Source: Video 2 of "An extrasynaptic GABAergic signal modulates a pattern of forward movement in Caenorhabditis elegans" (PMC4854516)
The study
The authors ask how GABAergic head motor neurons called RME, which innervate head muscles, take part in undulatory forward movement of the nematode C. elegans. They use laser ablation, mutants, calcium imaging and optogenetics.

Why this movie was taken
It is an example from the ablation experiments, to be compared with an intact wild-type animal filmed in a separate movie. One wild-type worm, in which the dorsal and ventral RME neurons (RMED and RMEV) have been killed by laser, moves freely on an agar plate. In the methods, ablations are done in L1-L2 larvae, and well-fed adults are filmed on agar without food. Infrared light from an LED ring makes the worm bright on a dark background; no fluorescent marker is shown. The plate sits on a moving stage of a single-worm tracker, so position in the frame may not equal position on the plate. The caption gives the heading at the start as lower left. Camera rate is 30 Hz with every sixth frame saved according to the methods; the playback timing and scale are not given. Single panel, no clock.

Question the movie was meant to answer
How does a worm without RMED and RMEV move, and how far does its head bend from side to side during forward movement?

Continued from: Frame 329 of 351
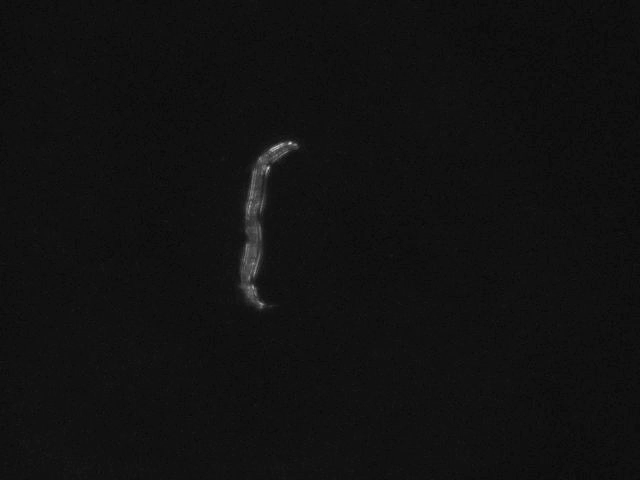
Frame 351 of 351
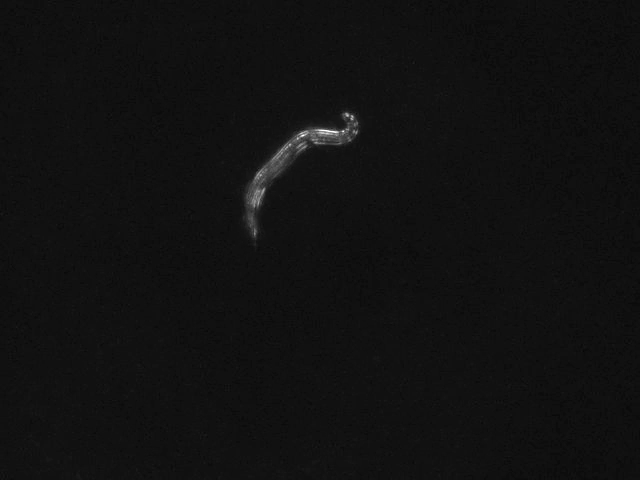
The head circuit did end the stroke that was softening last time: within four frames the opposite muscles flex the nose the other way, and by six they bend it slightly past a right angle. The nose then swings past a right angle to the first side and finally curls to about 130-140° on the other, pointing partly backward. Same-side strokes come about 15 frames apart (3 s at 0.2 s per frame). SMD excitation still alternates without RMED and RMEV, probably with too little GABA to limit it reliably.

The tail advances about a third of a body length without reversal. The older neck bend slips back slightly and still turns the rear by about 45°, whereas the bend that began slightly past a right angle opens to about 30° behind the neck and then nearly flattens, so the course veers. Cord circuits and body mechanics thus pass on head bends unequally.

Across the movie, ablation leaves rhythm and propulsion working while head bends run deep on both sides. Comparison with the intact worm must show how much is abnormal.

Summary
In forward crawling, head motor neurons such as the SMDs alternately excite dorsal and ventral muscles, and cord circuits help carry the bends tailward. From other work, RME GABA limits head bending. Here the worm keeps both rhythm and propulsion without RMED and RMEV. Over about 70 s (at 0.2 s per frame; some stage moves hide frames), the head swings to both sides, mostly every 2.6-4 s, with most strokes between a right angle and about 145°. Body bends stay nearly fixed on the agar as the worm slides through them, so thrust is good, and they usually flatten toward the tail.

Most deep curls are cancelled by opposite ones, but some change the course: by about 40° at roughly 17-25 s, by about 50° the other way at 31-42 s, and by about 90° at 58-65 s. One brief reversal, of about a tenth of a body length, occurs near 44-45 s. The worm ends in another deep curl.

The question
The worm still crawls forward with an alternating head and a travelling body wave. Measured between nose and neck, its head strokes have a median depth of about 118°; roughly nine in ten pass a right angle and about four in ten pass 120°, on both sides. The shallowest forward strokes reach only about 80° (near frames 185 and 315), so depth varies.

In the separate movie of one intact worm, the same measure gives a median of about 95-100°, with only 2-3 of 14-15 strokes past 120°. Its mid-body bends are no shallower than in the ablated worm, so the excess here sits in the head. In a worm without SMDs the median is about 65°. This fits a brake lost with RMED and RMEV, but each condition is one animal, and the intact worm was filmed for only 60 frames. An intact head also bends past a right angle at times, so no single deep curl proves the effect.

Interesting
Head bends reach the body unequally: some that begin slightly past a right angle nearly flatten by mid-body, while others remain deep (frames 124, 176 and 351). Cord circuits or body mechanics may filter head output. I am fairly sure of the pattern, not the cause. Curvature maps from intact and ablated worms, with calcium imaging of B-type motor neurons, could test this.

Between frames 290 and 328, a fold too deep for the next stroke to cancel gives a turn of about 90° without a preceding reversal. Weak head restraint may make steering noisier, but intact worms also turn steeply, so confidence is low. Turn rates and stroke asymmetry could be compared across many animals, along with SMD imaging.

Stroke depth varies even where the swing period is nearly steady (frames 177-213), and side switches are often complete within about six frames. Rhythm and bend depth may be controlled separately. Confidence is moderate because some frames are missing. Continuous high-speed recording, and optogenetic inhibition of RMED/RMEV or SMD at set phases, could test whether depth changes without period.

